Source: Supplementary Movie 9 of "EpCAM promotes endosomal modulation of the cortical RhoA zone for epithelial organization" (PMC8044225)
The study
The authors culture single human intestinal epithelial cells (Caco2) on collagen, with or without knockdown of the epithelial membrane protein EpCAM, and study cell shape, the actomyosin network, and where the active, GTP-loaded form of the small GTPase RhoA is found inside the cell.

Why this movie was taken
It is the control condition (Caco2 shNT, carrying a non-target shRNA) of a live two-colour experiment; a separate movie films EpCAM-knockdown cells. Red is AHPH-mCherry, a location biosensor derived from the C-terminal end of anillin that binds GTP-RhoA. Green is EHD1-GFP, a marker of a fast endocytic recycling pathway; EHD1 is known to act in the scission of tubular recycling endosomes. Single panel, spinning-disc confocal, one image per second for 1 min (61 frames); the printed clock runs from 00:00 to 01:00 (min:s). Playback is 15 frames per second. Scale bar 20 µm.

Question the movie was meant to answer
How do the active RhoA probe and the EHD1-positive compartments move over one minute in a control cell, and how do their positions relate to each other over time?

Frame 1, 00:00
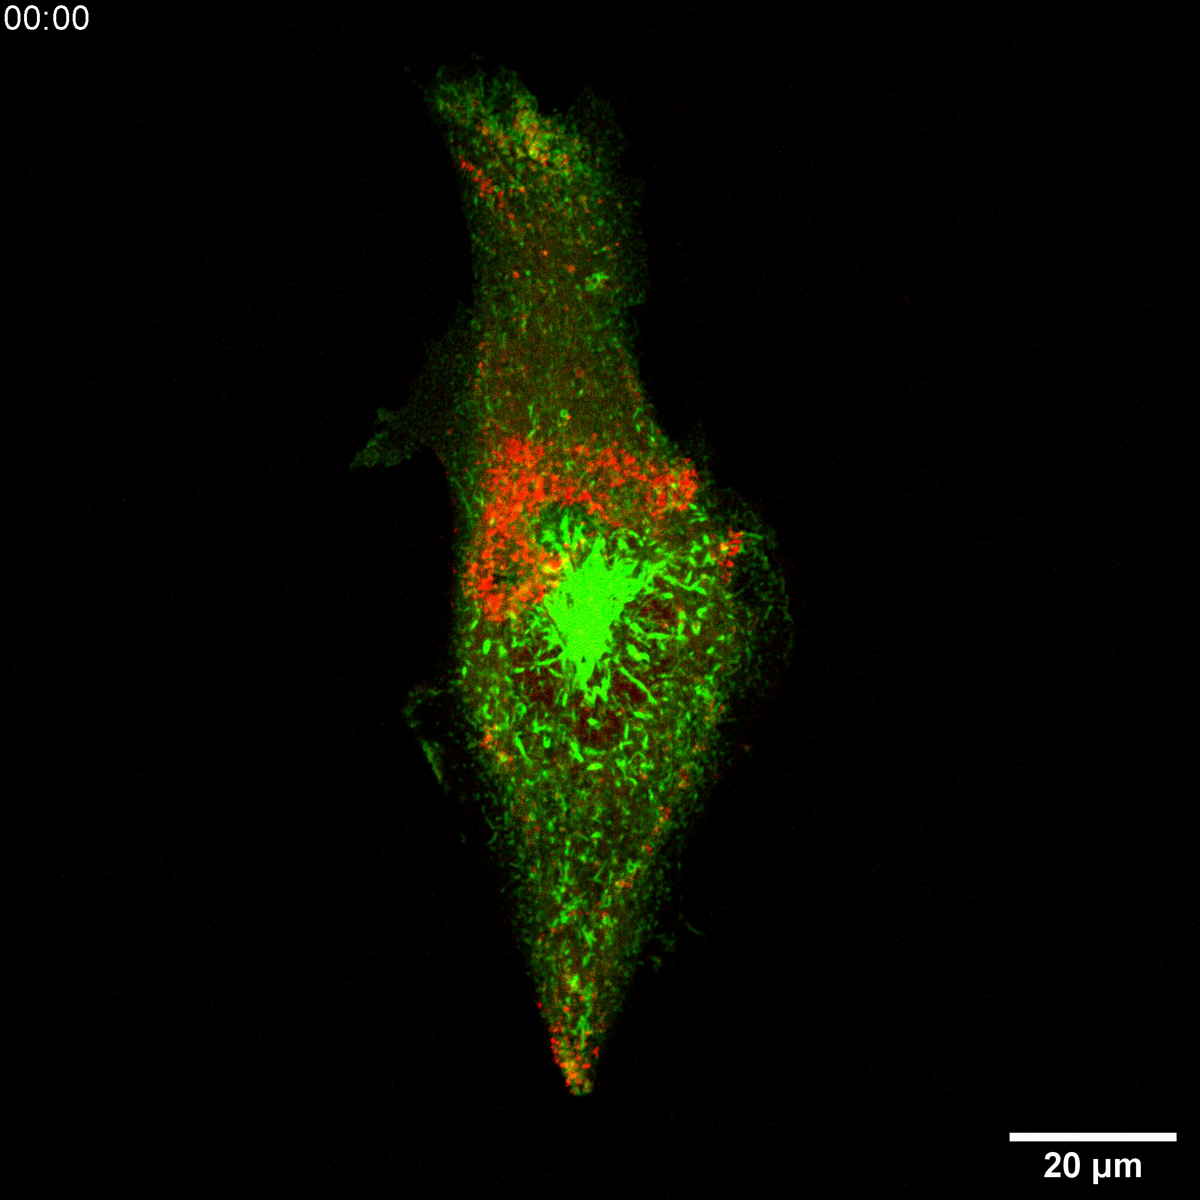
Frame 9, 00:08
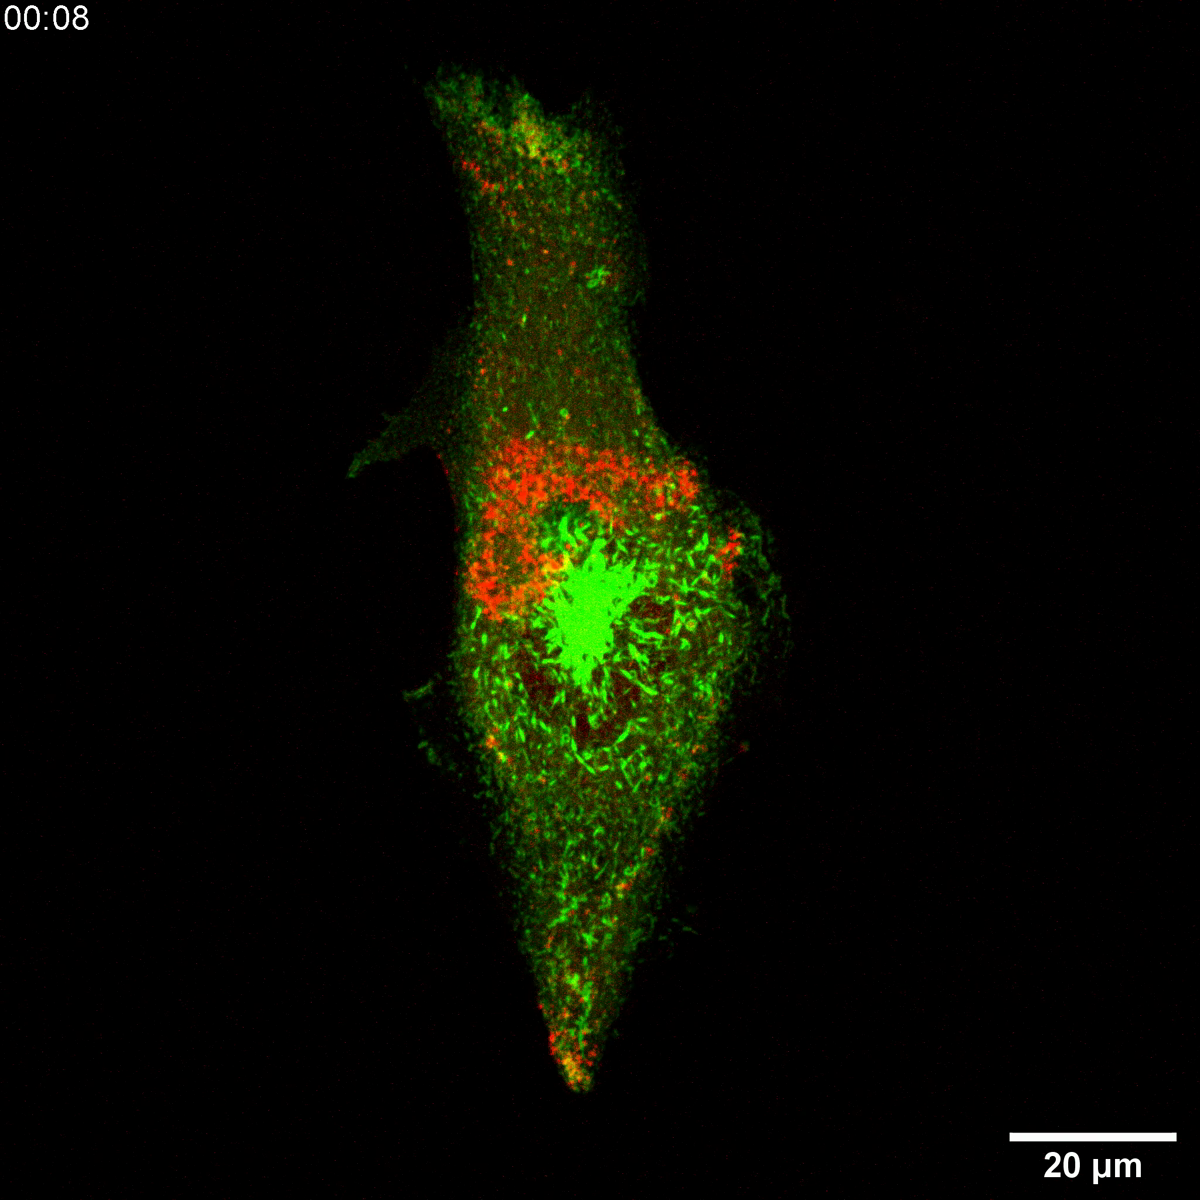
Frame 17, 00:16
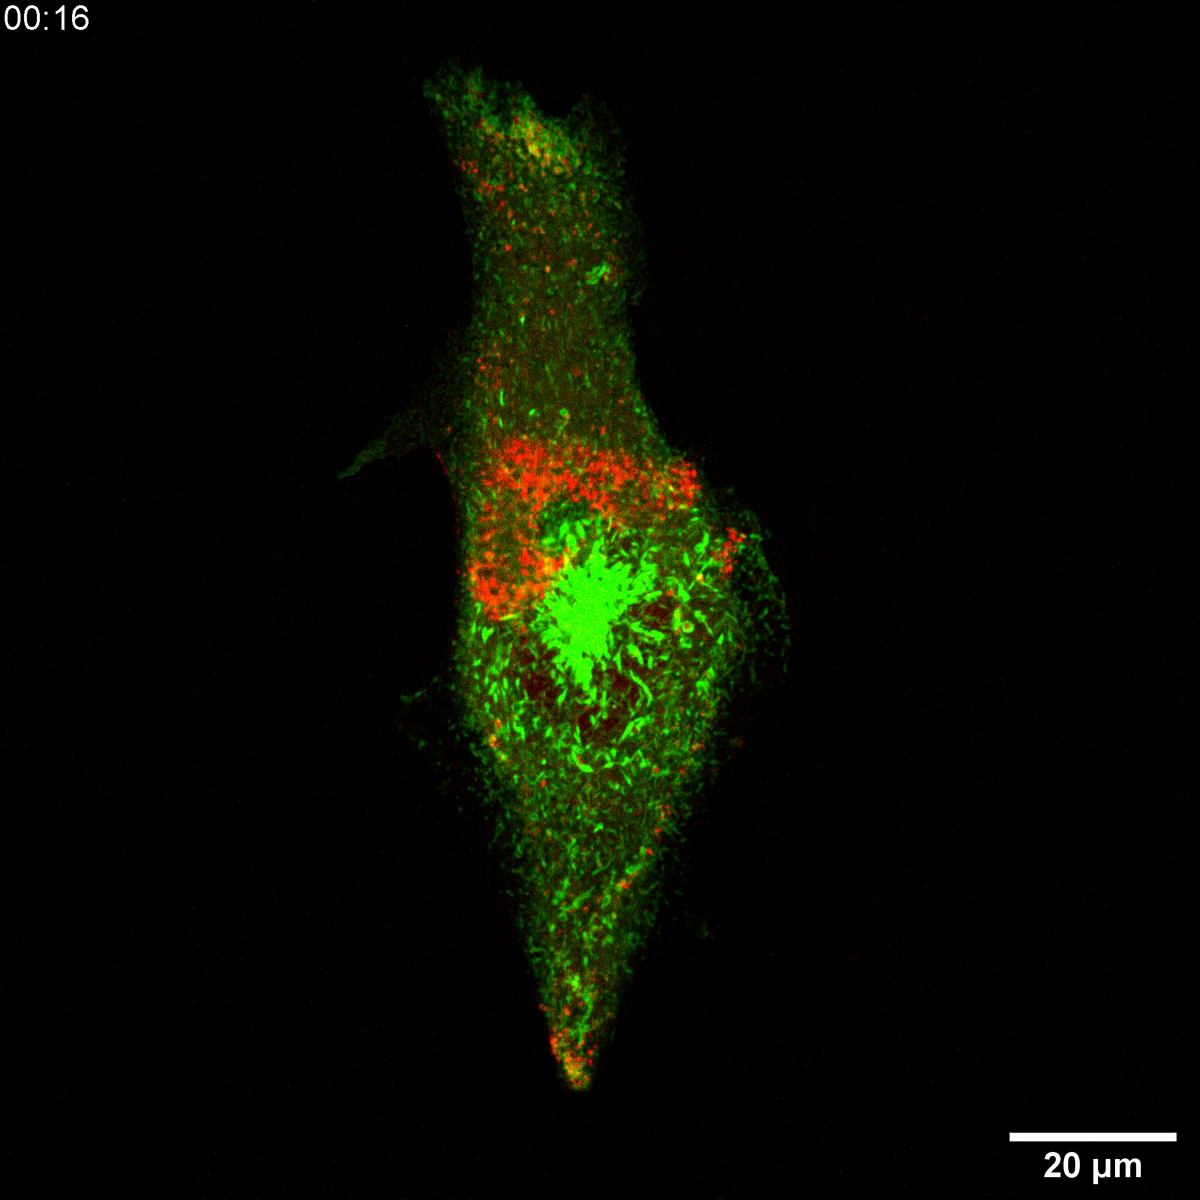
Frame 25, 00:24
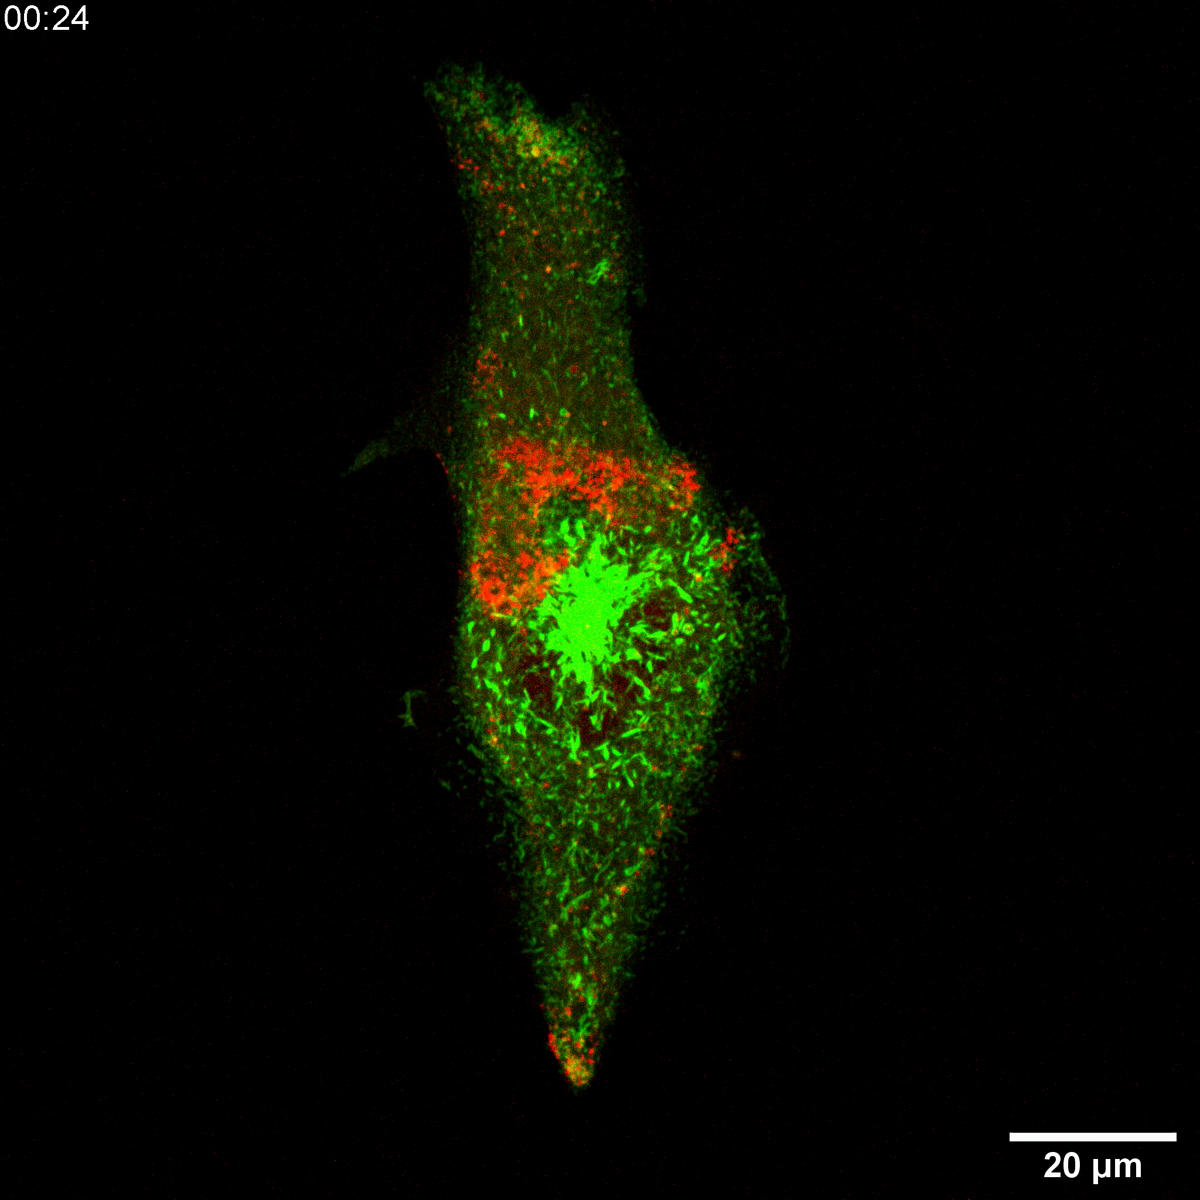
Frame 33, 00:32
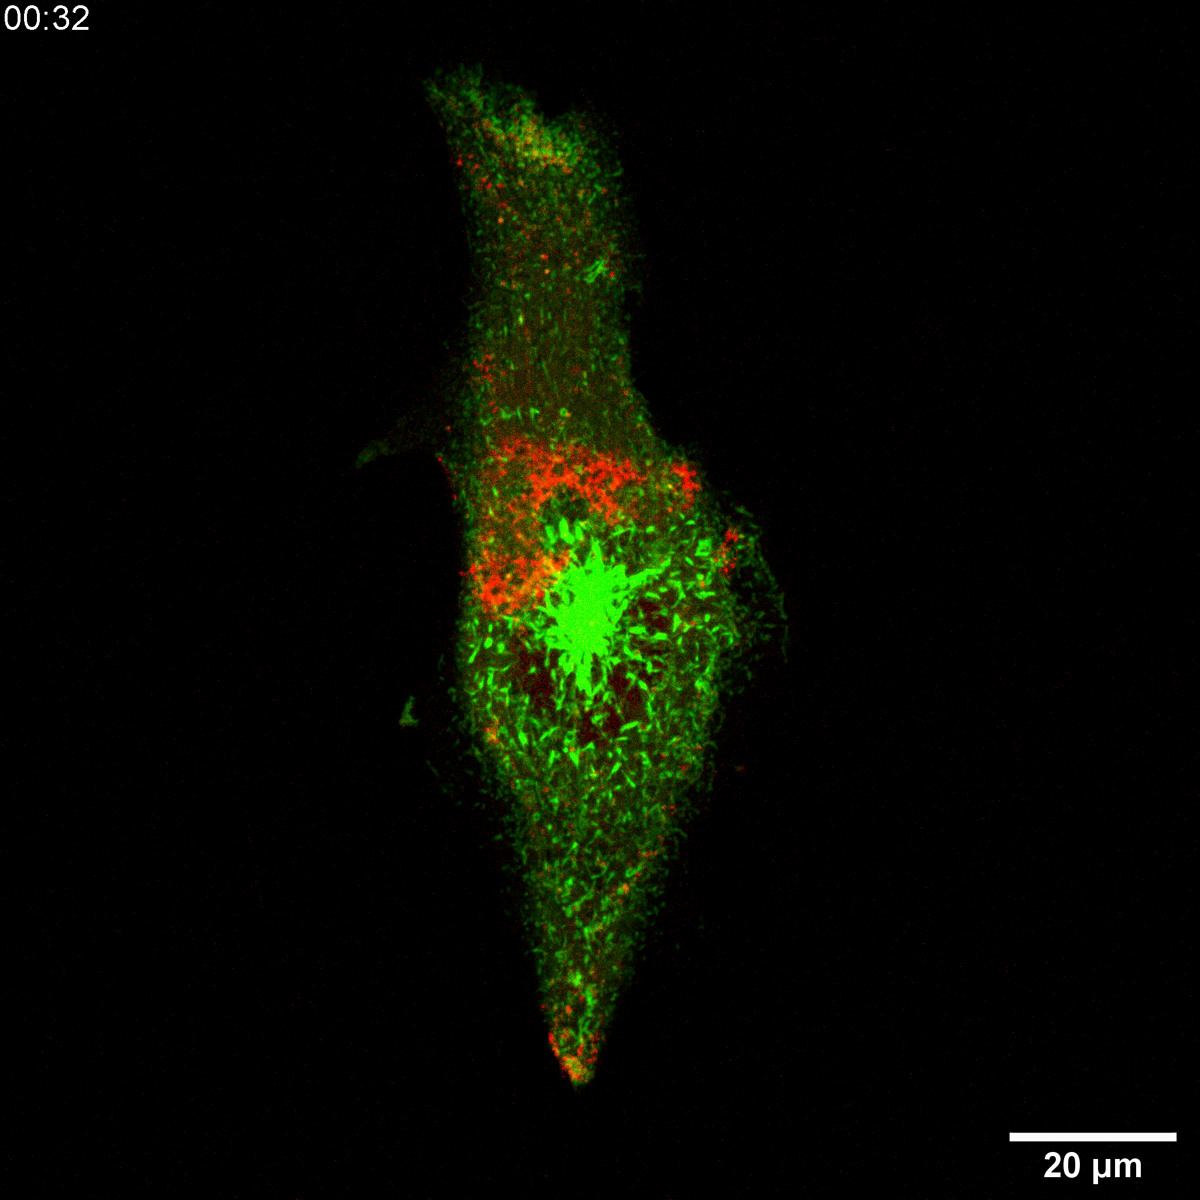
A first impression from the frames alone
A single AHPH carrier travels directionally through the neck and pauses at a double-labelled spot. Frames: an AHPH spot without EHD1 moves nearly 6 µm toward the broad end between 13 and 22 s, reaching about 0.9 µm/s. It meets one EHD1 spot for about a second and stops at a stationary spot with both markers, from which an AHPH spot later separates. Knowledge: this speed fits microtubule motors, and a soluble biosensor moves processively only if it is bound to a carrier. Inference: RhoA can stay GTP-loaded on a moving vesicle and may be handed over at EHD1 membranes. This is one track.

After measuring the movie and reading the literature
Authors' own example: active-RhoA vesicle pauses and leaves
In one cell, one small vesicle carrying the active-RhoA probe runs about 6.5 micrometres, overlaps a resting two-marker spot for about four seconds, and a probe spot then appears 1.2 micrometres further on; the authors already show this very event in their close-up movie and figure.

First, what is missing: the motor, the GTP state on this vesicle, fusion, and any effect of EHD1 on stopping cannot be tested in this movie, and the run-stop-exit rests on one event in one cell.

The event itself is real. In the neck of this control cell one bright AHPH spot is found in 10 of 10 frames from 13 to 22, covers 5.5 µm, and reaches a stationary spot about 6.6 µm from its start at frame 23. Mean speed is about 0.62 µm/s, single-second steps 0.16 to 1.25 µm. It overlaps an EHD1 spot on one frame, 21, and the double-labelled spot in frames 23-26. From frame 27 a red spot stands 1.2 µm further on and lingers there. The first reader described this well.

It is not a new finding. Supplementary Movie 10 is a crop of exactly these frames, 16 of 16 matched. Fig. 8e shows the same track with an arrow on the leaving vesicle, and the text concludes that vesicles enter and leave EHD1 compartments, so RhoA may stay active. Fig. 8f plots contact times.

What the pixels add is modest and mixed. Red flux during overlap is near the sum of two spots, and most green stays with the resident, which suits one carrier that docked and left. But after separation the resident has lost about 25% of its red, more than bleaching of about 7%, and the leaver is about 15% brighter than the arriver. That direction suits a small transfer, or swapped identities; clipping and focus leave it open. Red spots also stood at both places in frame 12, before the carrier arrived.

Does EHD1 cause stops? It cannot be told. A quarter of 240 shifted paths touch an EHD1 spot, against one touched frame on the real path. Paused and moving steps meet EHD1 about equally, 6% and 5%; a stricter threshold gives 10% and 7%. Colocalisation counts depend on colour mixing in the rendered movie. Movie 12 shows by eye the authors' contrast, AHPH held at tubule ends for a minute.

Microtubule transport is plausible from speed (established knowledge), and our text search found no test of it in the paper. The run is about three times faster than any speed plotted in Fig. 6h, perhaps because of 5-s sampling (inference). The 200 nm bar of Fig. 8e cannot fit the movie and is probably near 2 µm.

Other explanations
1) Transfer or brief fusion and re-budding (the 'handover'): about 22%. For: resident red falls about 25%, more than the 7% bleaching, while the leaver is about 15% brighter than the arriver; resident green falls too, from 2,344 (f26) to 1,580 (f27). Against: clipped peaks, focus change, and one event; the gain is only half the loss. 2) Chance crossing or pause at an unrelated spot: about 15%. For: the real path touches EHD1 in 1 of 10 frames, and 25% of 240 shifted paths touch at least once; paused steps near EHD1 6% against 3% shifted (n=248), moving steps 5% against 3% (n=120); with a stricter threshold paused 10% against 0% (n=91), moving 7% against 3% (n=61), which leans the other way. 3) Different spots appearing in turn or swapping identity at the overlap: about 3% for the run, not excluded for the exit, since leaver flux (4,118) also resembles the former resident (3,997) and red spots held both places in f12. 4) Display, drift or splice artefact: under 1%; neighbours stay put and frame differences are smooth.

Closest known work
Nearest: PMC8044225 (opened, the source), same event and same reading; what is left beyond it is only the run speed, the flux balance and the shifted-path count. PMC9359993 (opened, passages): FERARI kiss-and-run of Rab5 and Rab11 vesicles with sorting endosomes, with cargo flow; similar transient contact, other markers and cargo. PMC6646525 (opened, passages): review of active Rho GTPases on endomembranes; general precedent only. Vassilev et al. (reference 91, RhoA on Rab11 vesicles in neural crest): known only through the source text; two searches did not find it; not opened.

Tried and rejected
First template match to Movie 10 failed because of its 1.7x magnification; over scales it was decisive. Peak colocalisation in the neck: 9-11% against 4% shifted, mirrored EHD1 5.6%, but rendered green carries red (60 of 255 in saturated green); subtracting 25-35% of the other channel gives 1-3%, at or below chance, and also removes true double labels. Knockdown cell 60% against 3%: different mask, display and density, so not used as proof. My first draft called the leaving flux equal to the arriving flux; averaging the same rows shows a 15% gain and a 25% loss in the resident, so that claim is withdrawn.

